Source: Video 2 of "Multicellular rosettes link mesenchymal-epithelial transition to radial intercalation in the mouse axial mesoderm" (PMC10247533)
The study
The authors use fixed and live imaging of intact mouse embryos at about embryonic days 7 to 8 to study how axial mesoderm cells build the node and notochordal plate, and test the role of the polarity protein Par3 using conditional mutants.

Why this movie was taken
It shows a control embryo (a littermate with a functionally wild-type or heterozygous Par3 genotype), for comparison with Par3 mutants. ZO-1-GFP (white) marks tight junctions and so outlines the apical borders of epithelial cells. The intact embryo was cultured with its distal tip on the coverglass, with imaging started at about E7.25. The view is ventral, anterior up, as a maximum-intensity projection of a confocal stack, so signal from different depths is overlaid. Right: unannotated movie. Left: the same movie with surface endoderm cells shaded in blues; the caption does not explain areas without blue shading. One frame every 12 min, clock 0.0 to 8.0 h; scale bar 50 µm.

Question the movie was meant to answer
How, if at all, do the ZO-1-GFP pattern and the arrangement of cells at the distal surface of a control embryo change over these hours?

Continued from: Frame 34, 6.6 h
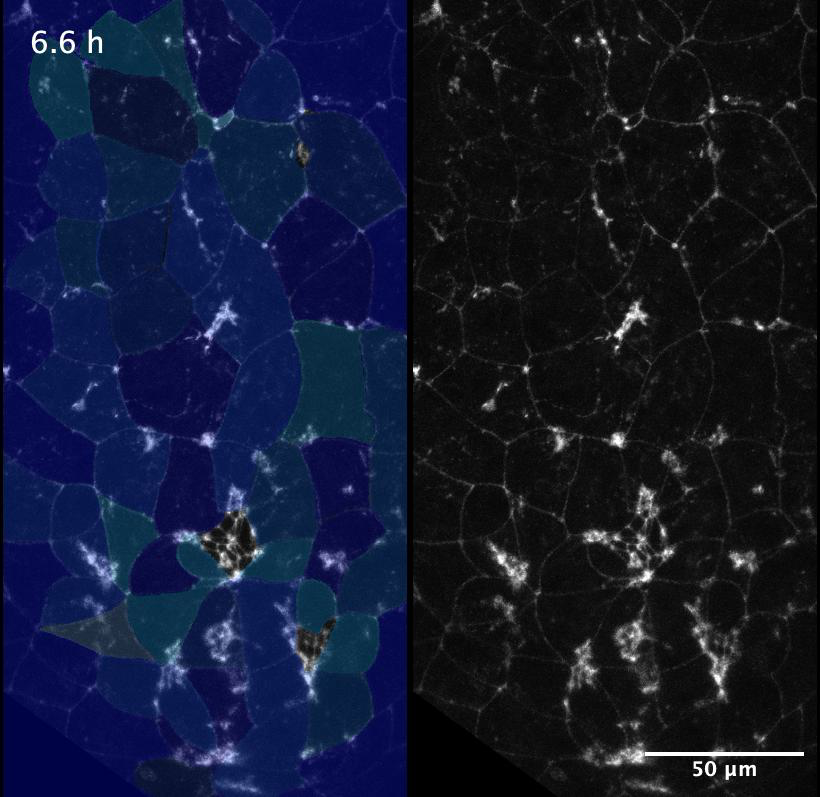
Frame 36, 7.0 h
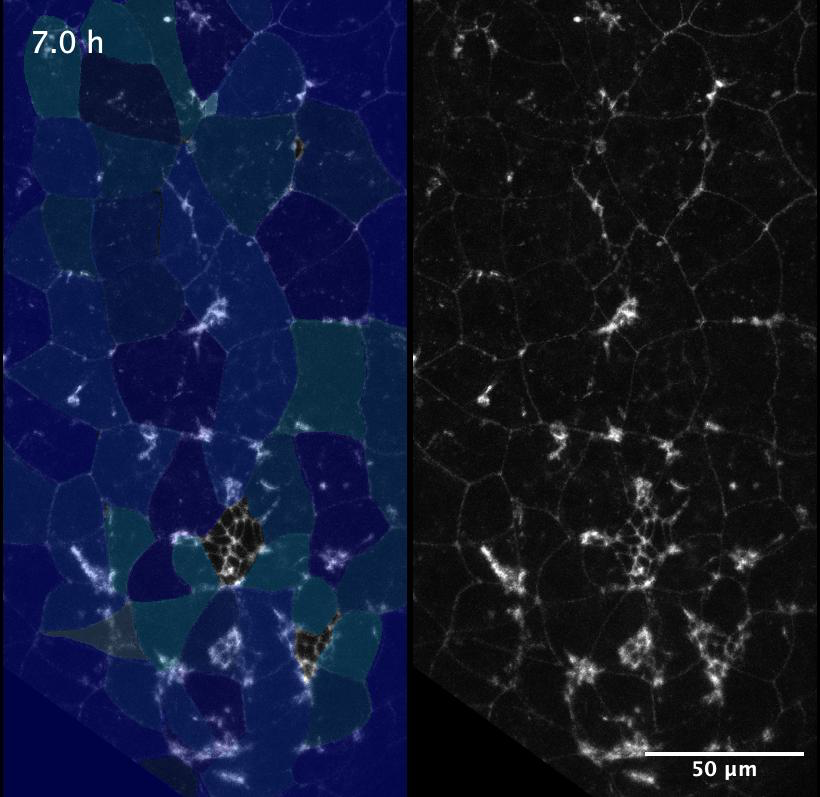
Mesoderm cells at the midline are now enlarging their shared surface mainly along the anterior–posterior axis. The unshaded patch lengthens from about 20 to 26 µm and widens only from about 17 to 19 µm. Inside it, thin ZO-1 borders enclose more clearly separated small apices, as expected if cells continue to sort shared junctions and more of them join the surface. Its front edge reaches the still-shaded anterior arm, and its back end changes from a point to a blunt edge that takes in the bright ZO-1 base, so the opening has now also given way at the vertex that had held its posterior tip.

The posterior-lateral group is following the same course: its clump resolves into a honeycomb of roughly 3 µm spaces, and some of that mesh extends under shaded endoderm, suggesting that apices form before being fully exposed. The midline group behind the main opening stays covered and becomes denser and more triangular, without clearer apices.

The small anterior oval contracts to about half its area but persists at the same junction, so it remains a possible third opening rather than a passing flicker.

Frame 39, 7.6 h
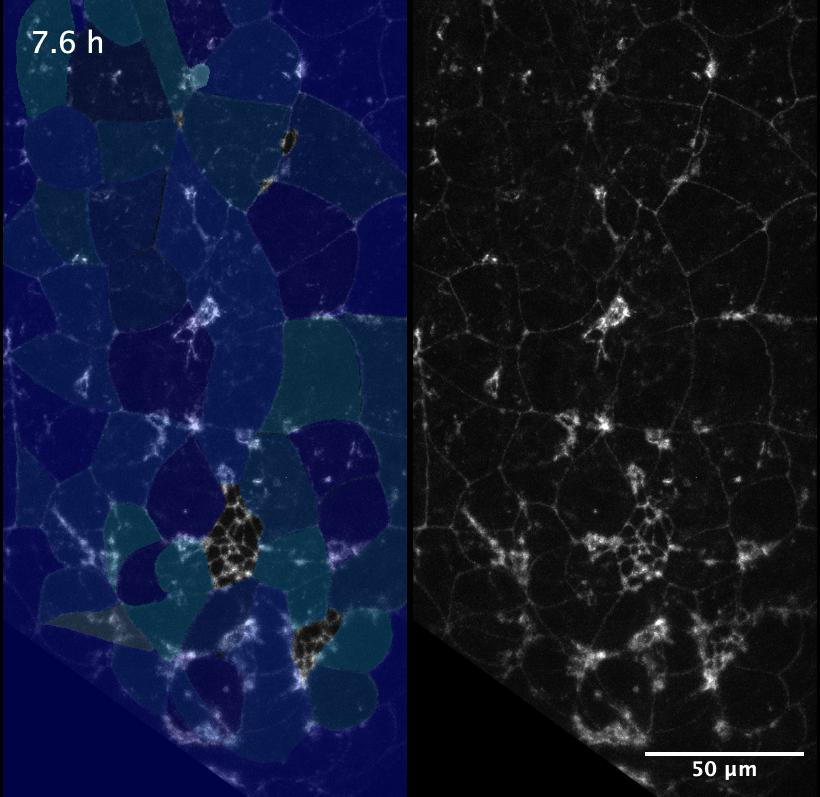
Mesoderm cells at the midline are extending their shared surface anteriorly, and covered neighbours are maturing into the same state. The unshaded opening lengthens from about 26 to 32 µm without widening, sending a narrow neck toward the anterior arm by 7.4 h. Behind the neck, the ZO-1 honeycomb spreads into thin-walled apices of uneven size, so lengthening probably combines apical expansion with recruitment from the front. The adjoining lateral clump loosens into a mesh linked to the honeycomb under shaded endoderm, a probable side route of recruitment. The posterior-lateral opening now grows faster in proportion, by about 40% against 15% at the midline, and its honeycomb spreads along the arm between the endoderm daughters.

Apical domains may also begin to form well ahead of emergence. About 60 µm anterior to the opening, a dense clump resolves into small loops beneath the endoderm. The covered posterior midline group shows a dark centre at 7.2 h but then elongates, without a lasting honeycomb.

The anterior oval re-expands to about 7 µm, and two smaller unshaded specks lie at other endoderm junctions. These may be isolated emerging cells: a companion control movie labels similar slivers between endoderm cells as emerged axial mesoderm.

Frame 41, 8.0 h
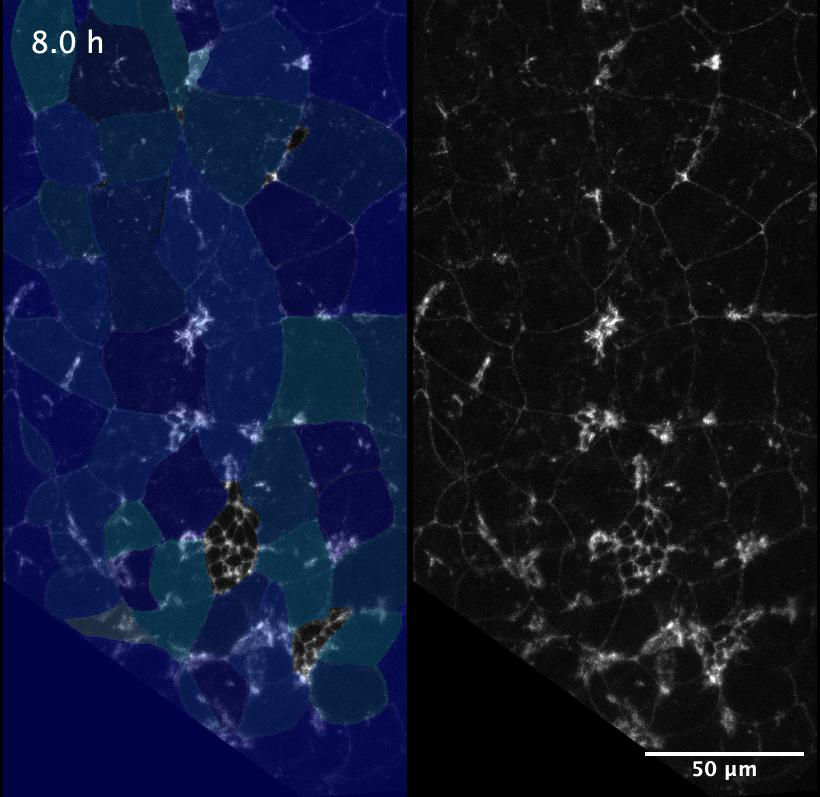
Mesoderm cells at the midline are now refining their shared surface more than enlarging it. The main opening gains only 2–3 µm in length at nearly constant width, about 7% in area, while bright clumps in its posterior half partly give way to thin ZO-1 borders around distinct polygonal apices. The anterior arm stays covered.

Separate groups are probably linking up. The covered posterior midline clump spreads sideways until it nearly meets the posterior-lateral mesh, whose opening still grows and extends a tapering arm between endoderm cells. Two foci ahead of the main opening also join. The far anterior clump loses its small loops and becomes branched again, so if those were apical domains they did not last. The small anterior openings persist, one now with a bright ZO-1 vertex.

Over 8 h, this control embryo went from a continuous endoderm roof with scattered ZO-1 clusters to multicellular patches of small apices, probably mesoderm, opening at several sites while roof cells divided around them. Most of the roof remains, so a continuous notochordal plate has not yet formed.

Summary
Mesoderm cells beneath the endoderm probably gather ZO-1 into shared junctional clusters, sort these into small apices, and open them through the roof as groups. At 0.0 h, large endoderm cells formed a continuous cover over scattered ZO-1 clusters. By 3.0 h, the clusters had become denser midline foci and streaks. The main cluster then branched and hooked (3.6–4.2 h) and met endoderm borders (4.4–4.8 h). A small unshaded patch lay over it from 4.4 h and widened from 5.0 h, when a second opened posterolaterally. The dense mesh resolved into a honeycomb by 5.8 h. By 8.0 h, the main opening was about 35 by 17 µm and held at least a dozen small apices, and the second covered about 140 µm².

The endoderm stayed closely packed around these sites while its cells shifted and divided. At least nine cells constricted abruptly into two outlines, most of which then spread again, very probably divisions although no DNA marker shows it. The tiny wedged endoderm apex that seemed to be exiting survived: it is an obvious small cell again by 6.6 h and larger at 8.0 h.

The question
The movie answers this partly. ZO-1 clearly goes from thin endoderm outlines with scattered clusters (0.0 h), through dense midline foci (3.0 h) and thick meshes at small openings (5.2 h), to honeycombs of small polygonal apices (6.6 and 8.0 h). Cells at the surface change from endoderm alone to endoderm interrupted by multicellular patches, while other ZO-1 clusters remain covered. This fits the published outline, in which axial mesoderm forms rosettes with apical domains before joining the surface [PMC7618925]. The projection does not establish depth, cell identity or the moment of insertion; calling the new cells mesoderm rests on position, apex size, earlier work and the labels of a companion control movie. No continuous plate forms by 8.0 h, and without mutants beside it this movie cannot show what Par3 does.

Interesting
1. Apices may be organised before exposure: meshes with dark spaces extend under shaded endoderm at 6.6–8.0 h, and a companion control movie labels such covered honeycombs as unemerged axial mesoderm. Cells may polarise around shared junctions and emerge together. Moderate confidence. Optical sections with a mesoderm membrane label and apical markers such as podocalyxin and aPKC would test this.

2. The anterior endoderm separates from the main cluster. The wedged cell lies roughly 40 µm ahead of it at 0.0 h and 150 µm ahead at 8.0 h. This relative movement is fairly certain, even if the movie was registered on the midline; its cause is not. Tissue elongation or endoderm spreading could drive it. Tracking both layers, with local ablation or inhibition of myosin, would distinguish these.

3. Both main openings widen at 5.0–5.2 h between the two halves of an endoderm cell that is just dividing. Division may loosen the roof, or emerging mesoderm may steer where the daughters part. Low to moderate confidence: divisions are common here, and the midline patch was already present at 4.4 h. A nuclear marker and blocking endoderm division would test it.

4. Small unshaded specks lie at endoderm junctions ahead of the main opening, and one borders a bright ZO-1 vertex at 8.0 h. Junctions may be easy entry points for single cells; similar slivers are labelled emerged in a companion control movie. Low to moderate confidence, since shading gaps could mimic openings. Mosaic mesoderm labelling with longer imaging could test whether cells emerge there.

